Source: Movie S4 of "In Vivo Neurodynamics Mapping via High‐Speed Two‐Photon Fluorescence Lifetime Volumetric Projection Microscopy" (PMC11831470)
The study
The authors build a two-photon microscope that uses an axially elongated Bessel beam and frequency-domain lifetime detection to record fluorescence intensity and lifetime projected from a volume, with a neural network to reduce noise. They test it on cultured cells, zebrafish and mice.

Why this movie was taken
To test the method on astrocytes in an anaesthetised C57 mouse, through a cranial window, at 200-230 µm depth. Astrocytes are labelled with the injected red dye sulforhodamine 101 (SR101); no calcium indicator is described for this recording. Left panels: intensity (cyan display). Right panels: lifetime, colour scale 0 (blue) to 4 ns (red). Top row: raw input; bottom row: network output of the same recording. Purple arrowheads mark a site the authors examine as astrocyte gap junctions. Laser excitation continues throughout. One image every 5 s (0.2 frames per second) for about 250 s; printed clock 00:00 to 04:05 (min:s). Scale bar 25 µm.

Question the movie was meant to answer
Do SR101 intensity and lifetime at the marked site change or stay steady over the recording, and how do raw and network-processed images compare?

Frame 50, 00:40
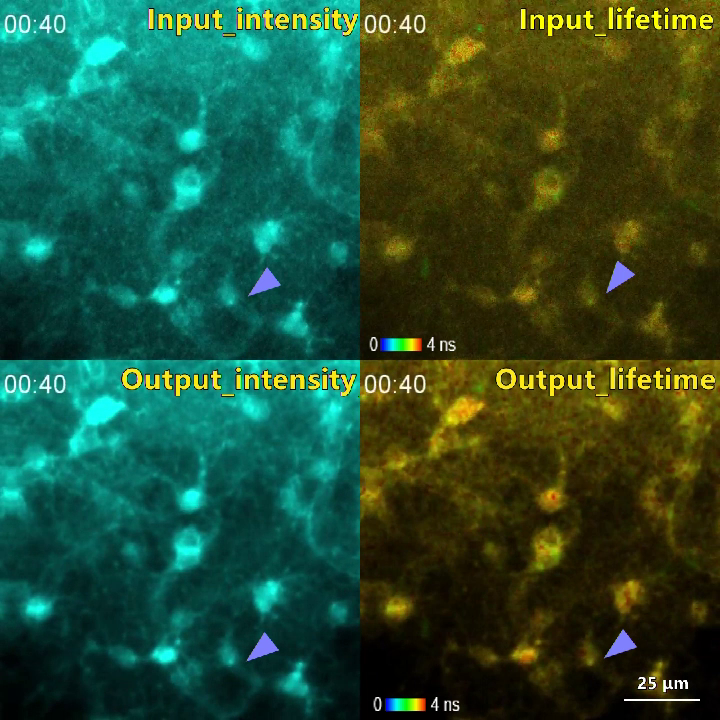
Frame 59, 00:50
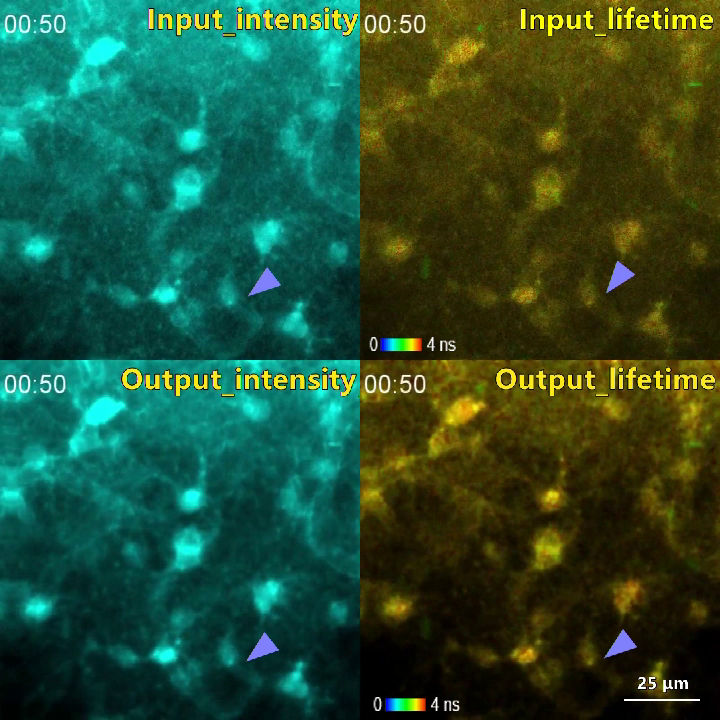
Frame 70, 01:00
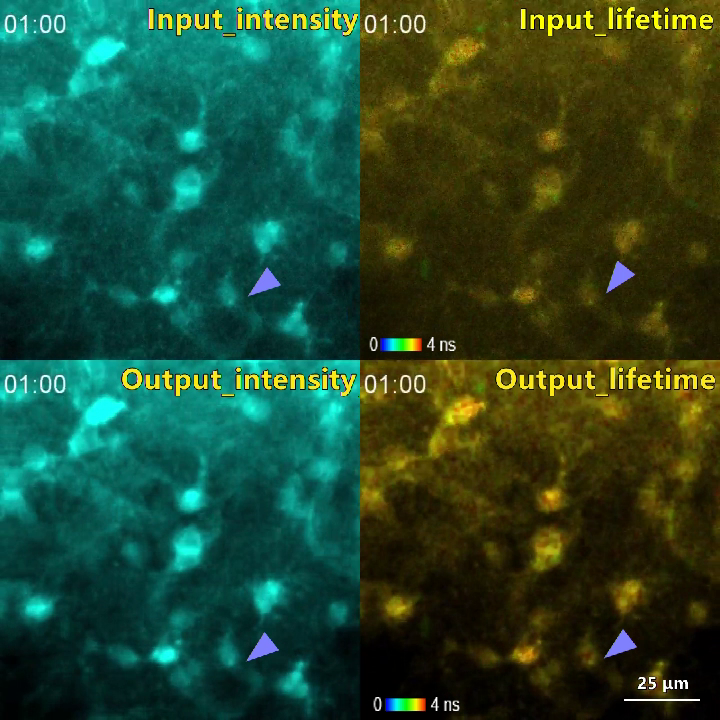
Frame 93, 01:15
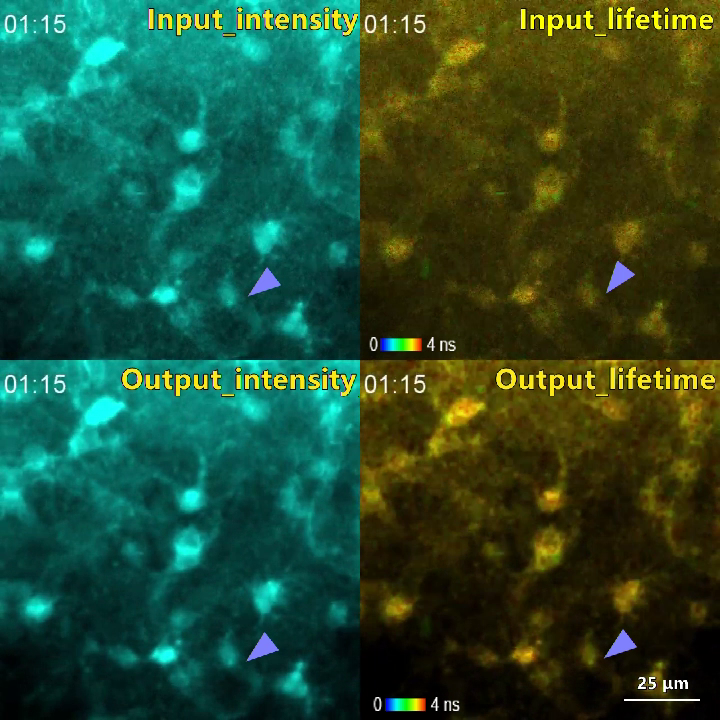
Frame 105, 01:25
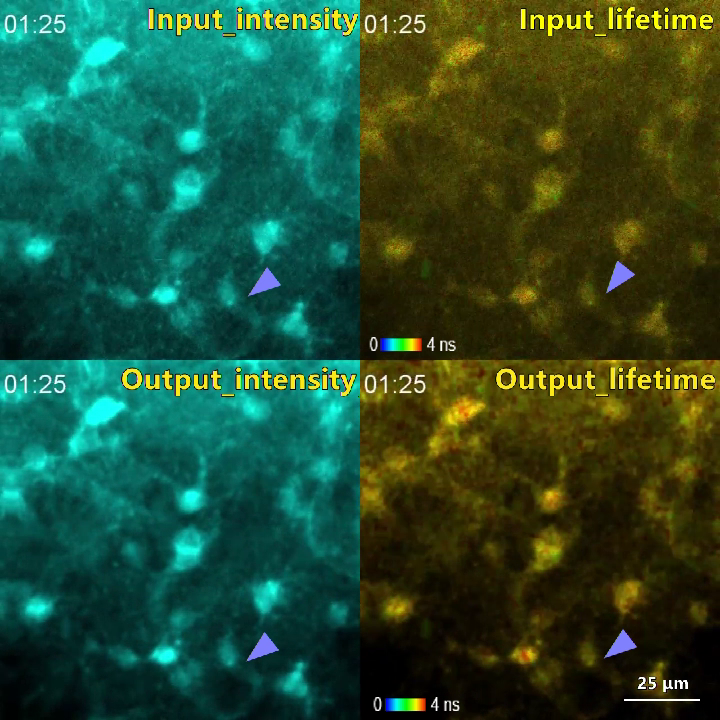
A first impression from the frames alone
Three brief short-lifetime events (00:15, 03:05, 03:15) border the same dark area, suggesting passing material rather than a gap junction opening. Seen: three spots at 00:15, a curved strand about 10 µm long at 03:05 and a tapered object about 14 µm long at 03:15 all lie around one dark area. Each is in raw and processed data and is gone by the next image. The neighbouring somata neither brighten nor dim visibly. Established: dye crossing junctions would move signal between cells and need not shorten lifetime. Inference: one fixed channel, perhaps a capillary bending round a neuron, carries fluorescent material. This competes with the authors' reading of gap junctions opening and closing at the same site. A brief change inside a fine astrocytic process is not excluded.

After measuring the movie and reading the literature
"Gap junction" flashes look like passing blood cells
Two brief flashes in a mouse brain, published as junctions between cells opening, are among 37 similar flashes in one recording, 28 of them away from the dark area by the marked spot, and they look more like material passing through capillaries, although no vessel marker was used to prove it.

The decisive test, laying the events over a vessel map, cannot be run here: no plasma dye was used, and no other movie uses SR101. What follows rests on one recording.

The authors mark one spot among SR101-stained astrocytes and read two brief flashes as gap junctions opening and closing. The first reader added a third and suggested passing material in a fixed channel.

All three are real: bright, short-lifetime, in raw and processed data, and confined to one image. At 00:15 three separate objects border the dark area; at 03:05 there is an oblique strand of 12 µm; at 03:15 a thin object of 16 µm. Four somata show no matching gain and loss.

The whole field contains 37 such events in 25 of 50 images; 28 are away from the dark area. Of the 37, 35 last one image and 26 are thin slivers along the scan axis, against 0 of 9 in a sign-reversed control. They lie along thread-like paths: the shortest tree joining them is 883 px against 1423 for shifted images, and the 28 distant events alone give the same result.

Some measurements cut the other way. A split-half overlap test failed. Nearest-neighbour clustering is also found in the soma-bound control, and disappears under a strict threshold, where 24 events remain and only the tree test holds. Nine of 37 events sit on bright structures, and only four of nine near the dark area are slivers. Between events the tracks show no sign of a filled lumen.

The pattern still fits rare fluorescent cells or particles crossing capillaries under a slow scan. Labelled leukocytes in mouse capillaries are described as shape-distorted, brief and recurrent in some vessels (PMC9128835). SR101 was injected into blood 3 h earlier, and in rats a related dye leaves vessels by 90 min. That the paths are vessels, what the carriers are, and why their lifetime is short are inferred or unknown.

Junction opening does not predict events across the field, several objects at once, or slivers. A change in endfeet lining vessels is harder to exclude.

The paper plots only the two events at its chosen site; its own 190 s panel shows a green stripe on another cell. The observation is confirmed. 'Passing material' is the best reading at about 75%, but one local channel is too narrow. The value is mainly as a caution about the published reading; what would be new, a short-lifetime signal from blood-borne material in SR101 imaging, is untested.

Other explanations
1. Gap junctions opening and closing (authors): about 5%. For: two events touch a stained cell at the marked site; only 4 of 9 events near it are flat, so the local events are the least streak-like. Against: 28 of 37 events are elsewhere; three objects at once; 6-16 µm objects; no reciprocal change in four somata. Connexin block untested.
2. Brief change in fine astrocytic processes or endfeet: about 10%. For: endfeet follow vessels, so tract-like placement does not exclude it; 9 of 37 events sit on bright structures. Against: 26 of 37 scan-parallel slivers, separate objects in one image, and 35 of 37 gone by the next image.
3. Detector spikes, scan glitches or false detections: about 7% for the set, and likely for some weak members. For: sign control not zero; flat shapes are what line noise gives; clustering weakens at a strict threshold. Against: seen in raw and output, tract-like tree, oblique and curved shapes, tree still short in 24 strict events. Network hallucination is excluded for the raw detections.
4. Motile perivascular or tissue cells: about 3%. Against: 35 of 37 gone in 5 s.
The four green changes on the ring-shaped cell at (190,180) were excluded and remain unexplained.

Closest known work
Nearest: PMC9128835 (opened). Same: brief, shape-distorted cells recurring in some mouse brain capillaries. Different: deliberate antibody label, vessels identified, no lifetime. What is left as new is only the short-lifetime contrast in an SR101 recording, and a likely vascular rereading of this paper's events.
Others opened: PMC3324425, iv sulforhodamine clears vessels, no moving bright cells in the passages read; PMC7693336, Bessel imaging, unlabelled red cells as dark streaks in dyed plasma; PMC5328990, SR101 limits, no warning of intravascular events in passages read; PMC10495839, Bessel capillary stalls; PMC11831470 (source). Not available: PMC4581919, rhodamine-labelled white cells.

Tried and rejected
- Dye-filled plasma: no lasting brightness or hue on tracks.
- Split-half overlap: failed, 131 vs 72 px; partly because five of the six images with dark-area events that survived cleaning, or all six, fall in odd-indexed images, but the failure stands as reported.
- Nearest-neighbour distance: passes at the working threshold, fails at the strict one, and is passed by the soma-bound control, so no longer used as main evidence.
- Spanning tree: kept; passes at both thresholds and away from the dark area, not in the control. It was chosen after the split-half failure.
- Greenness alone: many false hits by a saturated soma.
- Other movies as strict controls: none uses SR101.
- Flow speed: not estimated; line time for this recording not found.
- Literature: nine searches.

